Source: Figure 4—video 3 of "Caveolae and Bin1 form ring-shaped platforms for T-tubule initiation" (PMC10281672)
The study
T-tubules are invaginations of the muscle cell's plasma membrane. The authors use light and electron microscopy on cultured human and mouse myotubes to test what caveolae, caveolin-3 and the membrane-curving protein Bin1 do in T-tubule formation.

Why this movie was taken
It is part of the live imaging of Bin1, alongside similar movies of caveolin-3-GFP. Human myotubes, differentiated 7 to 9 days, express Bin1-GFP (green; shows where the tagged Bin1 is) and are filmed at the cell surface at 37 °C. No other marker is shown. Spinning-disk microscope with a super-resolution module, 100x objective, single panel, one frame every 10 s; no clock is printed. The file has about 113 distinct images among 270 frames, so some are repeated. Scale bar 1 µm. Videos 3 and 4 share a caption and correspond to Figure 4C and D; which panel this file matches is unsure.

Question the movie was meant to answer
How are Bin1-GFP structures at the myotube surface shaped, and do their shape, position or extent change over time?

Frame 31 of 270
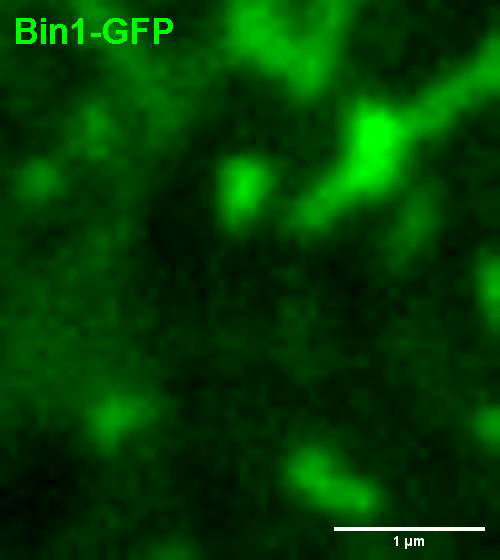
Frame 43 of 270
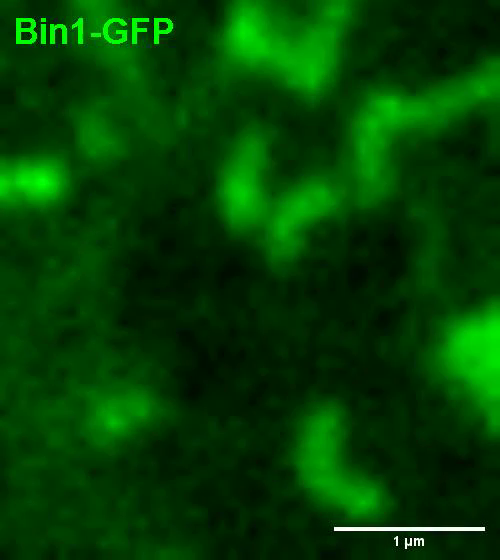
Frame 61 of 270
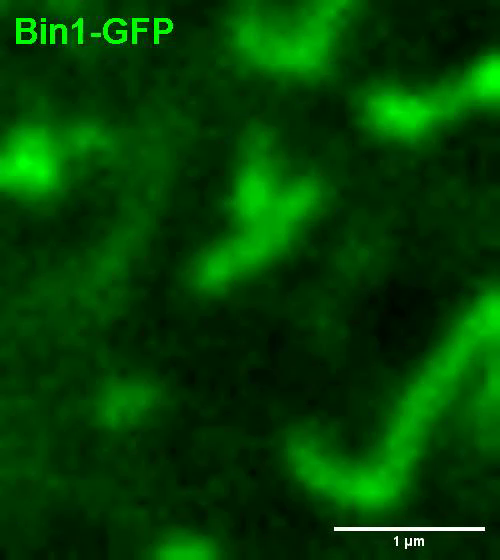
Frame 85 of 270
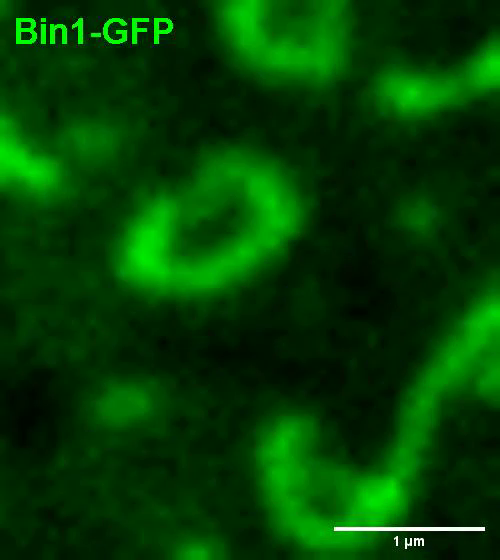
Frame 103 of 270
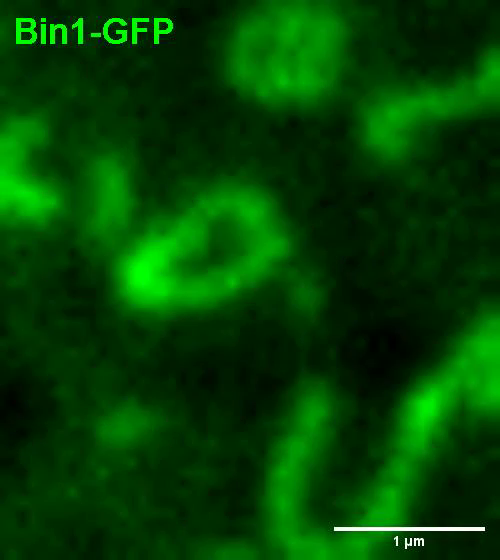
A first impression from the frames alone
A micrometre-sized Bin1 ring forms by two separate Bin1 pieces meeting, bending and closing end to end. Seen: a side-arm fragment and a neighbouring elongated punctum meet as a Y, the Y becomes a bent rod, then an open C, one end hooks inward, and the gap fills with Bin1 in about a minute. Traceable length increases during closure. Inference: ring formation here is curling of an elongating tubule with intrinsic curvature, rather than assembly of puncta around a circle or widening of a small ring. That gives a specific route to ring-shaped T-tubule precursors. Without a membrane marker, out-of-focus segments entering the section remain possible.

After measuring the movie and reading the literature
Bin1 ring closes from an open arc
In one filmed human muscle cell, a short bent rod of the membrane-curving protein Bin1 lengthened into an open C and closed into a micrometre-sized ring in about half a minute, gaining Bin1 signal as it did so.

Bin1 and caveolae form rings at the muscle cell surface from which T-tubules grow. How the ring itself arises is not described in the source paper. This movie shows one being born.

What cannot be tested comes first. There is one focal plane, one label and 10 s sampling, so mechanism, membrane continuity and a segment hidden wholly outside the section remain open.

What is seen: a punctum beside a branched tubule (f37) gives way to two rods (f43), a Y (f49-61), a bent rod (f67), a C (f73), a hooked C (f79) and a ring (f85). The object is open at all five thresholds through f79 and closed at four of five at f85. From f67 to f85 integrated signal rises from 851 to 1578 and covered perimeter from 0.61 to 1.00, without dimming of the existing arc. Tip-to-tip distance falls from 1.06 to 0.56 µm by f79 while the path lengthens from 1.39 to 2.00 µm.

So the arc both lengthens and bends. Pure end growth does not fit: skeleton path counted as new is about twice the net length gain. Intrinsic curvature is the first reader's inference and is untested; a curved substrate would look the same. The two-piece merger was seen once and is weak, since the rods are joined at lower thresholds and one Y arm vanishes.

A focus artefact is less likely. Other structures keep the same sharpness, and the gap is at background through f67, where moderate blur of the final segment would leave haze.

Repeats: an open arc precedes the ring in 2 of 2 Bin1 births seen whole, this one and video 4. Video 4's object is small, its hole depends on threshold, and its signal does not rise during closure, so signal gain holds in 1 of 2. A third Bin1 birth is cropped here but visible in Fig. 4D. In Cav3 movies 0 of 2 births go this way: one blob opens, one looped tubule shortens. A hook at lower right closed and reopened.

The paper prints the open C in Fig. 4C and D, but text, arrows and legend address tubules leaving rings, and Fig. 9 starts from a full circle. Fig. 6 shows fixed rings only. Early Fig. 4D time labels disagree with the movie by about 1.5-fold. The nearest outside result is static looping of zebrafish tubules.

Verdict: the event is real in this ring; closure from an open arc is a route seen in two Bin1 rings, printed but not described. Why the arc closes is unknown.

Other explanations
1. Parts of a loop or tubule already there tilt or slide into the section: about 0.25. For: single plane, neighbours jump by about a micrometre between images, and signal gain equals what new in-focus length would give. Against: other structures equally sharp and reference punctum flat; gap empty through f67 where moderate blur would leave haze. A segment wholly outside the section is not excluded.
2. Bin1 fills round a pre-existing unlabelled circular platform (for example caveolar): about 0.15. For: most of the arc stays in place. Against: the upper arm shifts inward and the path moves sideways; Fig. 9 puts Bin1 first. Cannot be tested without a second channel.
3. Puncta assembling round a circle: under 0.05 for this ring; no separate spots in the gap. Less secure in video 4, where spots precede the arc and lineage before f119 is unclear.
4. Widening of a small ring or blob: under 0.05 here, open at every threshold until f85. It is the apparent mode in Cav3 video 1, left.
5. Repeats, splices, display scaling: rejected.

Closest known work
PMC10281672 (opened; source) is nearest: same rings, and the open-arc frames are printed in Fig. 4C/D. Left as new: reading those frames as a route of ring birth, with measurements in one ring.
PMC10281668 (opened; Insight): Bin1 reshapes membrane into rings; no route.
PMC7381618 (passages opened; zebrafish): early connecting tubules 'frequently looped' and joined the sarcolemma away from their origin. Same: tubules loop. Differs: static EM, no ring closing on itself.
PMC3995651 (passages opened; BIN1 in C2C12 cells and liposomes): no arc-to-ring closure found.
PMC9181712 (passages opened; review): none found.
PMC4750063 (abstract only): simulated BAR tubulation.
Lo et al. 2021 (cavin 4-Bin1), cited by the source, did not come up in search and was not opened.

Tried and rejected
Repeated or spliced frames: 45 real images. Drift: corrected on a punctum. Global focus change: flat sharpness of other structures and punctum contrast. Faint pre-existing ring: synthetic-blur control. Pure end extension of a fixed arc, favoured in my first draft: withdrawn, because 'new' path exceeds length gain about twofold. Signal gain as a general feature: withdrawn, absent in video 4 during closure. First automatic scoring of video 4 found a hole only at f179; at higher thresholds a hole appears at f143, is lost at f149 and returns at f155. Upper V-to-ring: cropped at the file's top edge until about f91-103, not measured. Lower-right hook closed at f79 and reopened by f85, so hooking does not always yield a ring.

